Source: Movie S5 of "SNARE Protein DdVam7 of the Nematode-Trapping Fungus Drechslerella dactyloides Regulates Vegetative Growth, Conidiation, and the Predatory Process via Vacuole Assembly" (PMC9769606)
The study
D. dactyloides catches free-living nematodes with constricting rings, each made of two stalk cells and three ring cells; the ring cells can inflate rapidly when triggered. The authors study DdVam7, a homolog of yeast Vam7p, in growth, sporulation, trap formation and ring cell inflation, and examine vacuoles in hyphae and ring cells.

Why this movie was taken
It is one of two time-lapse movies of wild-type rings used to follow ring cells and their vacuoles around inflation. It is a single-panel light microscopy view of one constricting ring among hyphae. No fluorescent marker or dye is stated for this movie, so the colours should not be read as reporters. The trigger is not stated for this movie; elsewhere in the paper rings are stimulated with 55°C water or by nematodes. Frame interval, total duration and scale are not given, and no clock or scale bar is visible in the frames supplied.

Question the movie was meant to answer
How do the shape and size of the ring cells, and the appearance of their contents, change over time, if at all?

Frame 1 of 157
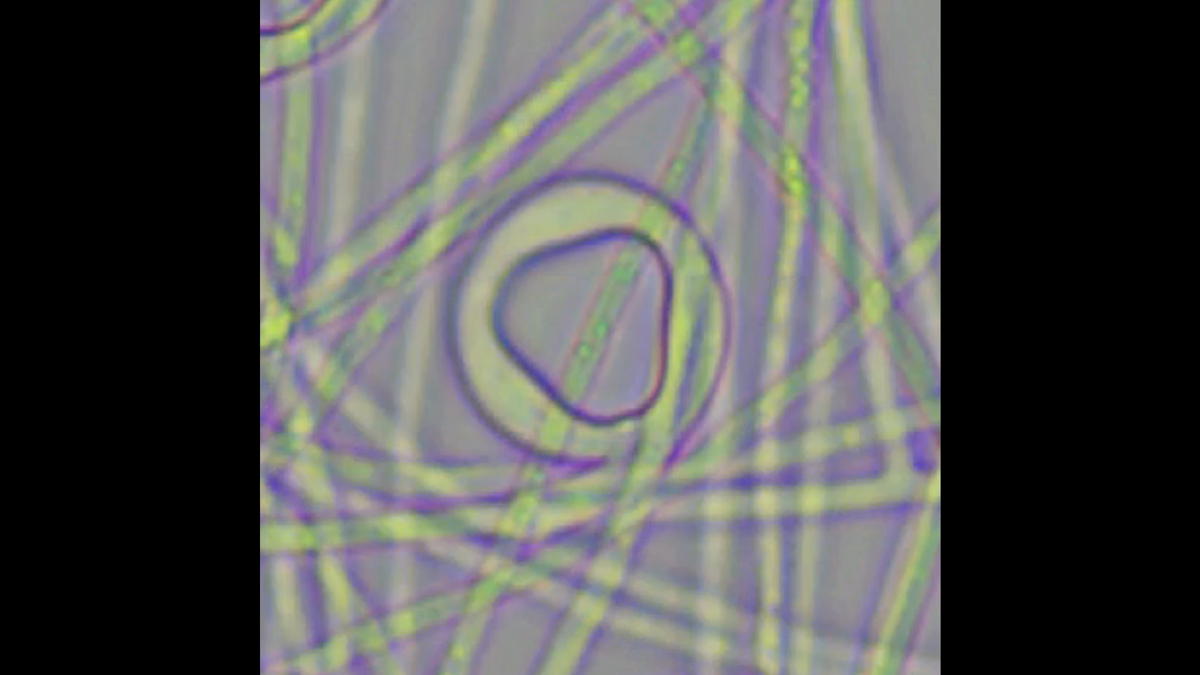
The wild-type trap is set but not sprung: its ring cells are still slender and curve around a wide-open lumen that could admit a nematode. *D. dactyloides* builds this ring from three cells joined end to end and carried on a two-celled stalk, which probably attaches at the lower side, where overlapping hyphae hide the junction. The lumen is a rounded triangle, as might be expected if each of the three cells forms one side, though I cannot resolve the septa with confidence. The hypha crossing the opening appears to lie in another plane and is not prey.

In this species, a passing nematode or 55°C water makes the ring cells triple in size within 0.1–1 s; the outer layer of the thickened lumen-side wall ruptures, the inner layer stretches, and a stored membrane reservoir is thought to supply new surface (PMC10651832). Vacuoles matter because they enlarge in inflated ring cells, and in yeast Vam7 is needed for vacuoles to fuse rather than stay fragmented (PMC11091695). This ring is one wild-type example to set beside loss of DdVam7, but how completely it inflates has to be judged from the movie itself.

At present the ring cell contents look fairly even, with no large vacuole distinguishable, whereas some neighbouring hyphae are granular. Without a vacuole dye, small vacuoles could be present but unresolved. The test is whether the cells close the lumen and their contents reorganise.

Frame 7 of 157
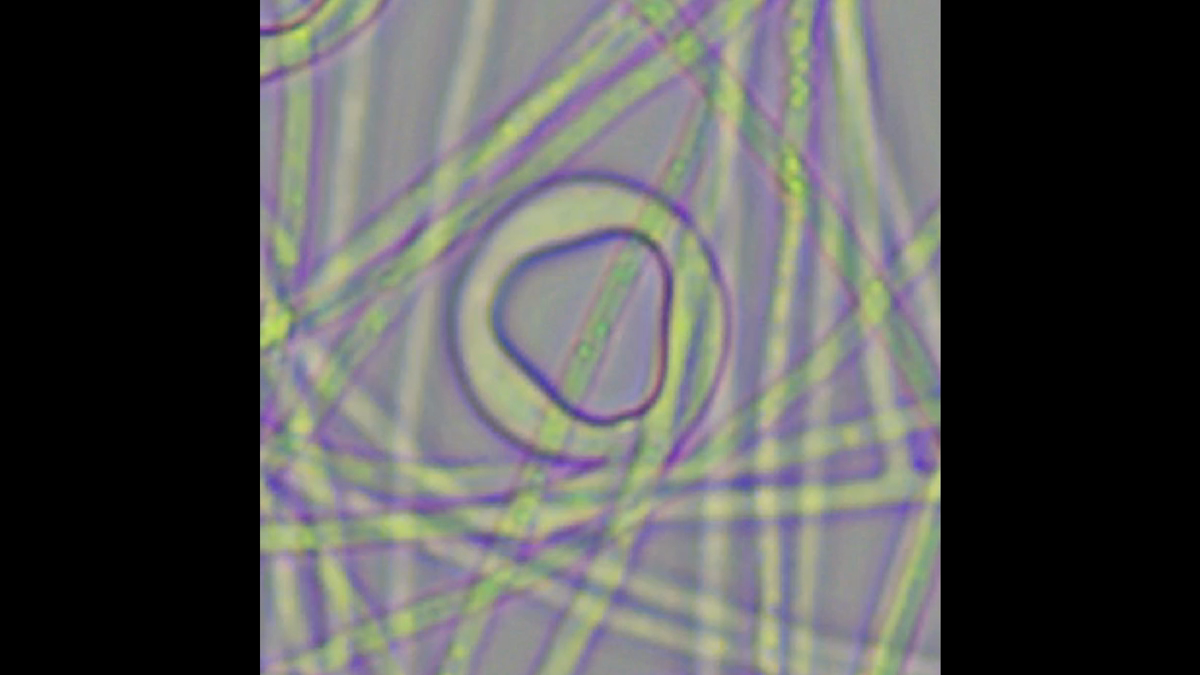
The ring cells are still at rest, with the lumen as open as before, both the inner and outer walls in place and no large vacuole appearing in their contents. In a resting ring, the wall facing the lumen is presumably still strong enough to contain the cells' turgor.

This interval adds little more, because the movie holds what is effectively one image throughout it. The motionless granules in the hypha crossing the opening therefore say nothing about cytoplasmic flow, and the unchanged lumen does not show that the set trap holds its volume steady. It gives a resting reference for shape and contents, but does not show whether a trigger has already been applied and the cells have yet to respond.

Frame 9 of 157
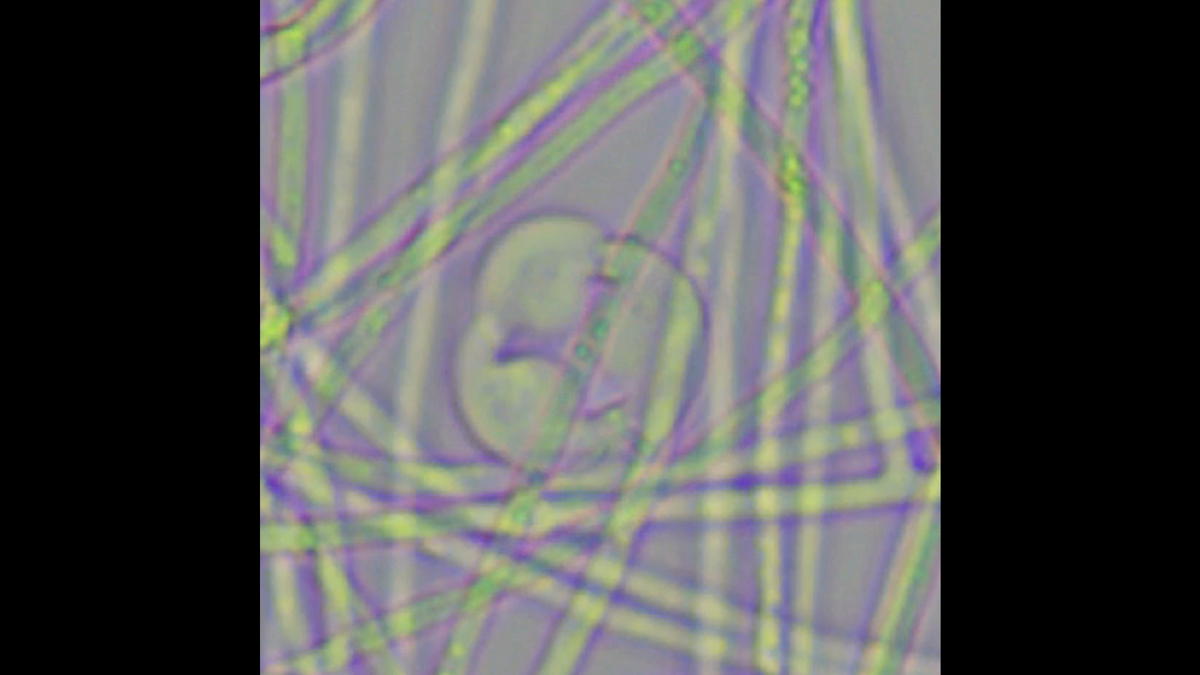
The trap has sprung: all three ring cells swell between one frame and the next, with no partly swollen stage captured, and fill most of the lumen. Closure is not complete, since open clefts still separate the cells. Those clefts lie near the corners of the former triangular opening, supporting the earlier guess that each cell formed one side. Growth is directed inward: the ring's outer outline becomes about a tenth narrower and pinches in at two cell junctions as the cells round up to about twice their resting width. The lumen-side wall has presumably yielded, with its outer layer rupturing and its inner layer stretching while stored membrane unfolds, as found in this species, where inflation takes 0.1–1 s (PMC10651832). The movie itself gives no clock for the speed.

The ring cell contents look paler, with faint mottling, consistent with dilution by water, although thicker cells and altered focus also reduce contrast. No vacuole boundary is resolved, so vacuole fusion cannot be judged yet. Neighbouring hyphae do not swell, so the response belongs to the ring cells. No nematode is visible in the lumen, and the trigger remains unknown.

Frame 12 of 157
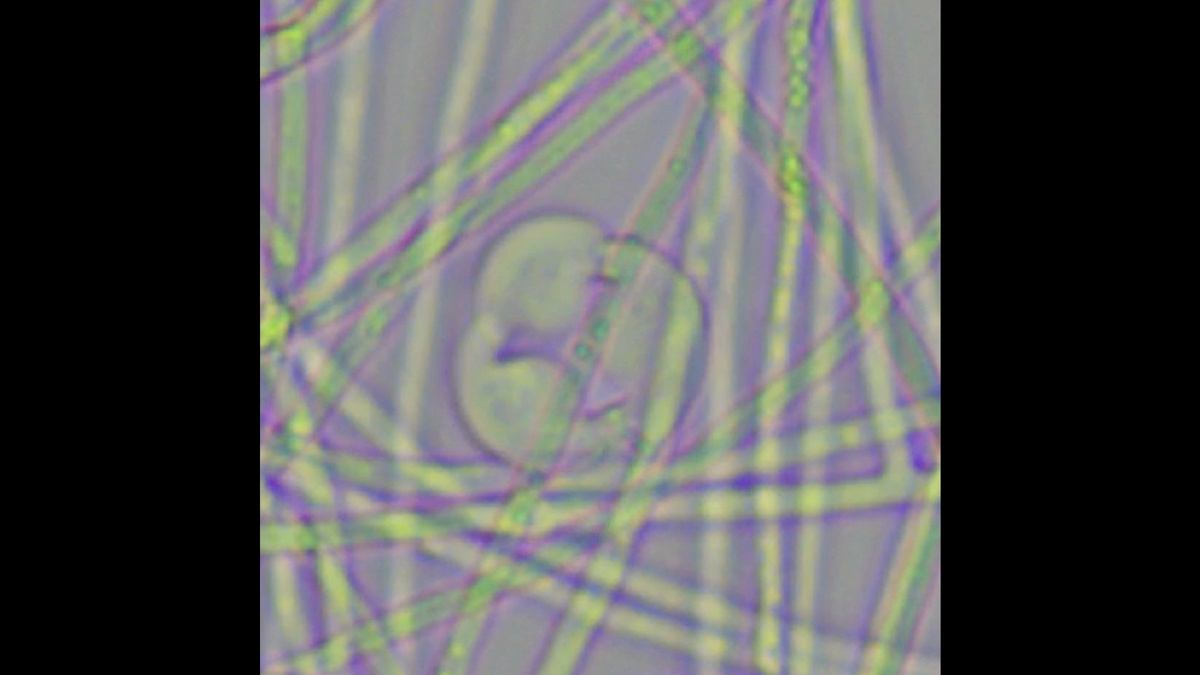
The ring cells are swollen and the clefts between them remain open, but this interval cannot show whether they have stopped swelling. The movie holds what is effectively the same image as when the sprung trap first appeared, so the unchanged outlines are no evidence of a balance between turgor and the stretched wall, nor of irreversibility.

What the image does show is that contact between neighbouring cells was not the only brake on swelling, because the clefts still leave room. A limit set by the stretched wall, by the water available or by the membrane reserve could each leave such a gap, and nothing here separates them. The faint mottling, clearest in the cell beside the widest cleft, may be small vacuoles or dense cytoplasm, and fusion cannot be followed until a new image arrives.

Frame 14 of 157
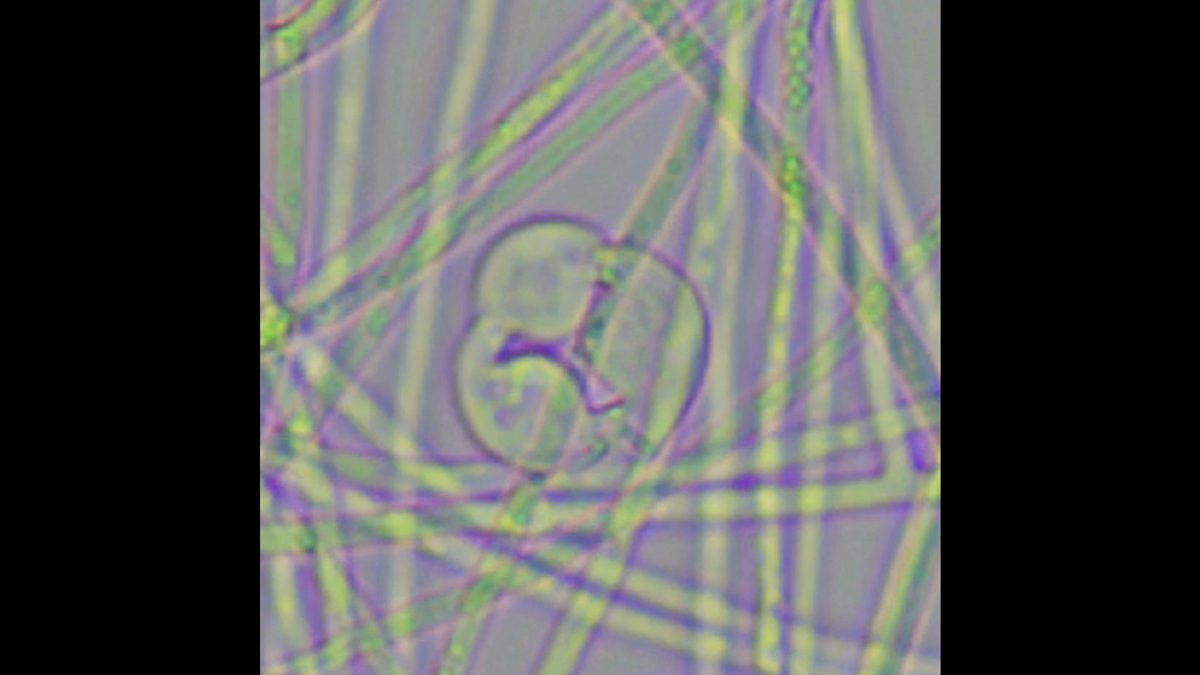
The ring cells keep the size and outline they had after inflation, but a shift in focus now brings the middle of the trap into view, so the newly visible detail should not be read as a sudden change. The clefts described earlier as separate are in fact joined: they meet centrally as one three-armed remnant of the lumen. Its arms widen toward the cell junctions, suggesting that each cell bulges most along its mid-length and is held back near the septa.

The ring cell beside the widest cleft contains several small rounded bodies separated by denser material, and the neighbouring cell has fainter ones, including near a junction. These are probably vacuoles with cytoplasm between them, though without a dye they could be other inclusions. If they are vacuoles, inflation finished before they had all merged into one large compartment. Whether they fuse later can now be followed, provided the focus holds.

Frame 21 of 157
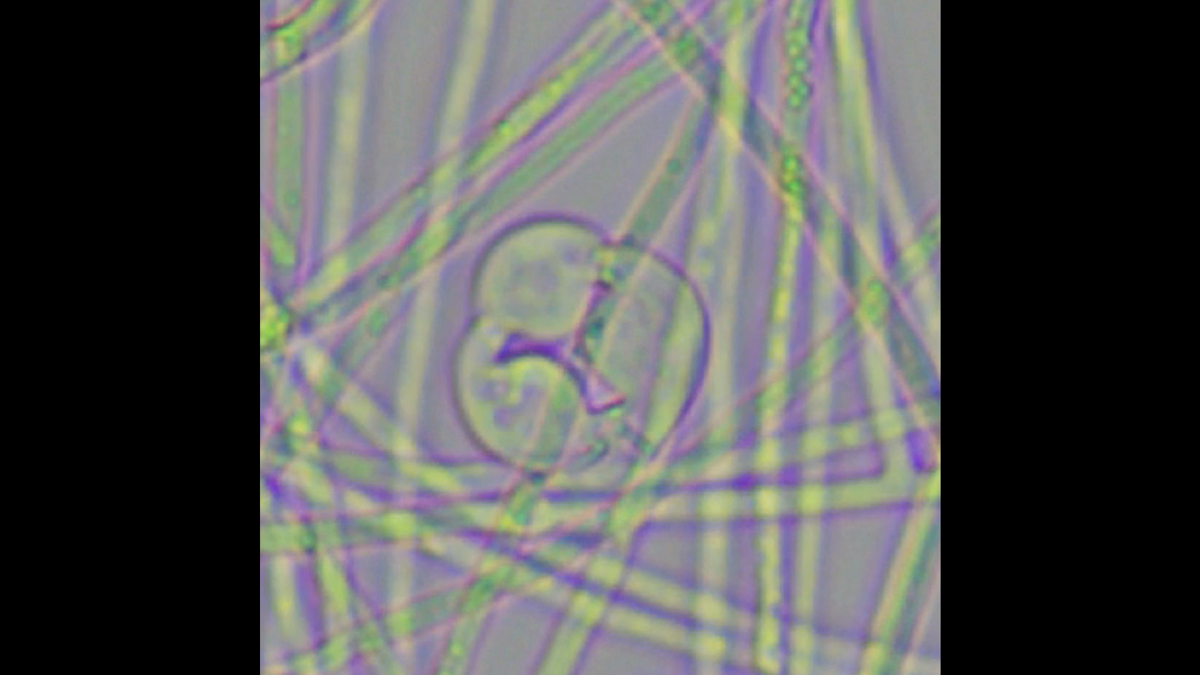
The sprung ring cells visibly change neither shape nor contents: the three-armed remnant of the lumen keeps its width, and the outer walls stay smooth and rounded. This is not evidence of steady turgor or an intact membrane, because what is effectively one image is held across the interval.

For the same reason, the small bodies in the cell beside the widest cleft, and the fainter ones next door, keep their number and arrangement without showing that fusion is absent. Which parts are vacuole and which cytoplasm remains uncertain, because contrast here depends on focus; the patches could equally be cytoplasm between larger pale vacuoles. What stands is the state itself: the cells are swollen, their contents are subdivided, and a gap still separates them.

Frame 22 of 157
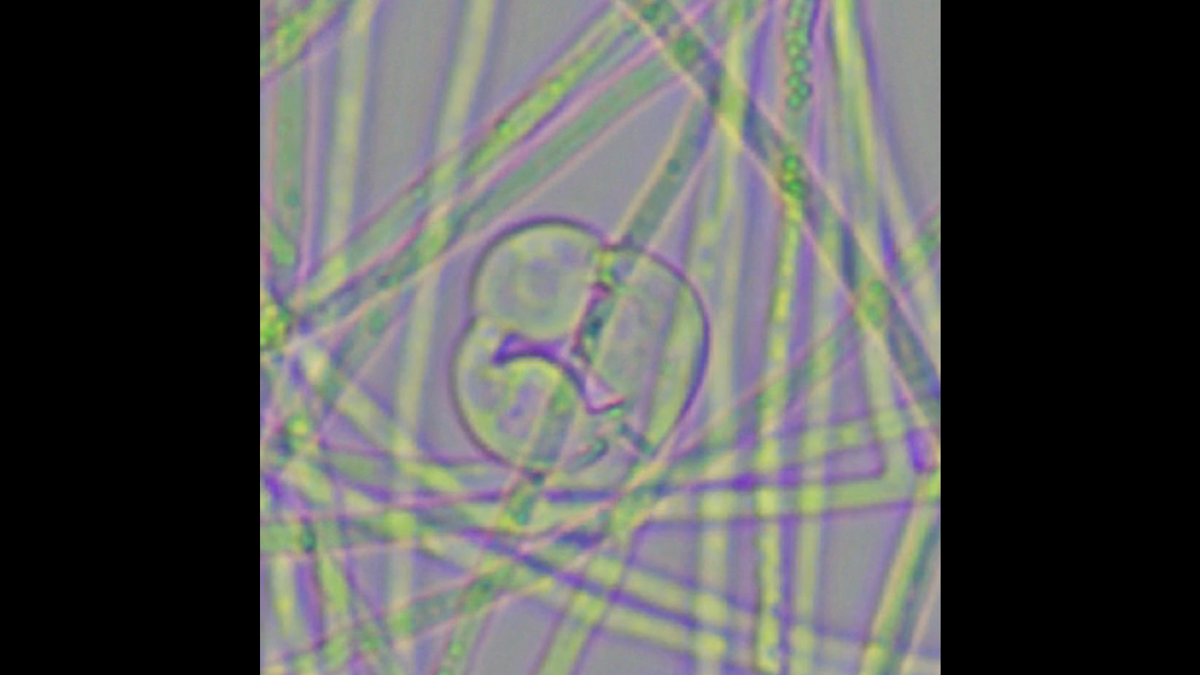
The ring cells' contents come into clearer view while their size stays the same, and this is better read as a change of focal plane than as fusion. In the cell beside the widest cleft, the cluster of small rounded bodies gives way to fewer, larger pale compartments: an oval one toward the outer wall and an elongated one nearer mid-cell, with denser material between them. The adjoining cell shows a clearer rounded outline around its central patch, possibly a vacuole boundary.

The whole field refocuses in the same step: hyphae and their granules far from the ring also change contrast while staying in place. A deeper plane through the same cell would replace small profiles with larger ones without any vacuole merging. Some real remodelling could be mixed in, since the ring cells change more than the hyphae, but this single step cannot separate the two. The lumen remnant keeps its width, so nothing here drives further closure.

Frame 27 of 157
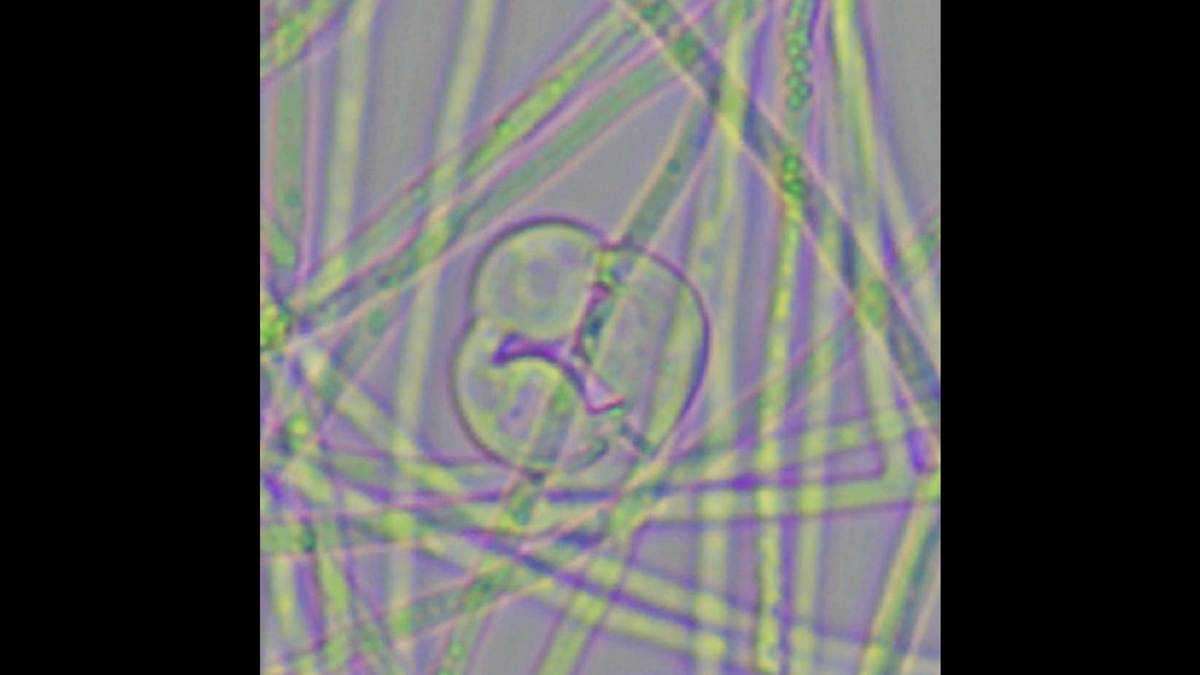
The sprung ring cells show no visible change in volume or internal layout, but the interval holds what is effectively one image and cannot test either. The three-armed lumen remnant is still open. In the cell beside the widest cleft, the oval compartment near the outer wall and the elongated one nearer mid-cell still have denser material between them, and the adjoining cell keeps the rounded outline around its central patch.

If these compartments are vacuoles, each swollen cell still holds more than one. Whether they are stable, or merge in steps, cannot be said from a repeated picture, and the equally still granules in neighbouring hyphae carry no information about cytoplasmic movement here.

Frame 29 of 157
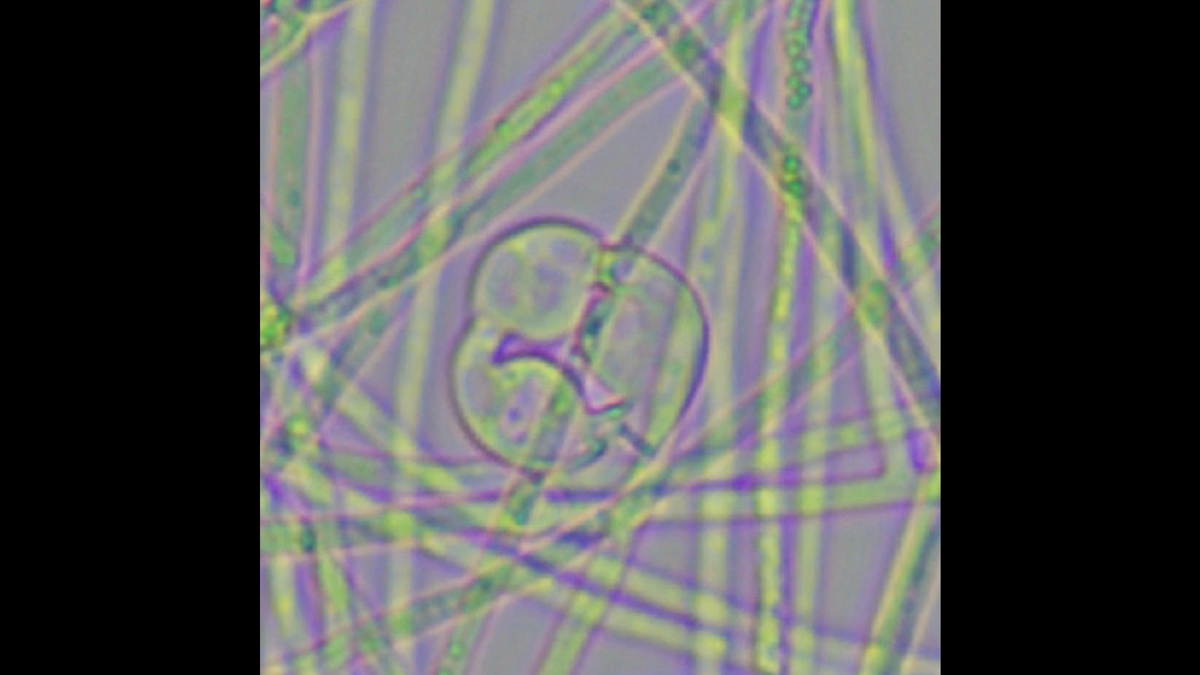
The ring cells remain swollen to the same size while more of their internal subdivision comes into focus, most clearly in the cell across the lumen remnant from the one beside the widest cleft. Its single rounded outline gives way to two large pale ovals side by side and a smaller one near a junction, with denser material, probably cytoplasm, between them. The hyphae around the ring also refocus in this step, so these compartments, probably vacuoles, may well have been there already. The opposite of fusion is seen, since more compartments are visible.

In the cell beside the widest cleft, the oval and elongated compartments persist. The small dense body in the elongated one looks rounder and a second now stands out near its far end; they could be inclusions in vacuolar sap or cytoplasmic bodies lying above or below it. The cells change more than the hyphae, so some real movement of contents is possible but not proven.

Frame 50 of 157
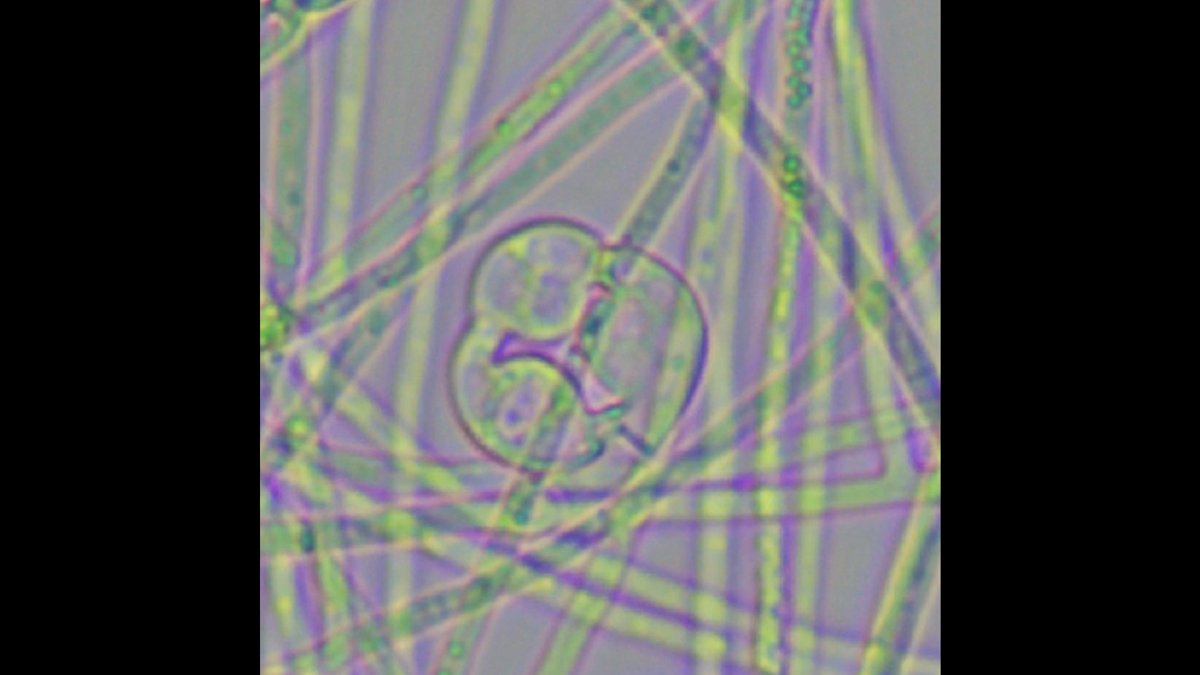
The ring cells stay the same size, and the lumen remnant stays open, while their contents appear as better-defined compartments. In the cell across the remnant from the one beside the widest cleft, the two ovals and the smaller compartment near the junction stay separate, and the denser bands between them grow more distinct. These look like several vacuoles pressed together, with cytoplasm squeezed into thin partitions. The third ring cell, fairly even until now, develops faint rounded outlines along its pale middle, possibly vacuoles of its own.

In the cell beside the widest cleft, the two large compartments persist, and both dense bodies, the main one and its companion near the far end, stay in place and keep their contrast. That argues against free drift in fluid sap, unless very little time has passed.

No compartments visibly merge. The surrounding hyphae are still sharpening slightly, so focus drift may account for part of the clearer boundaries, and vacuole growth remains unproven.

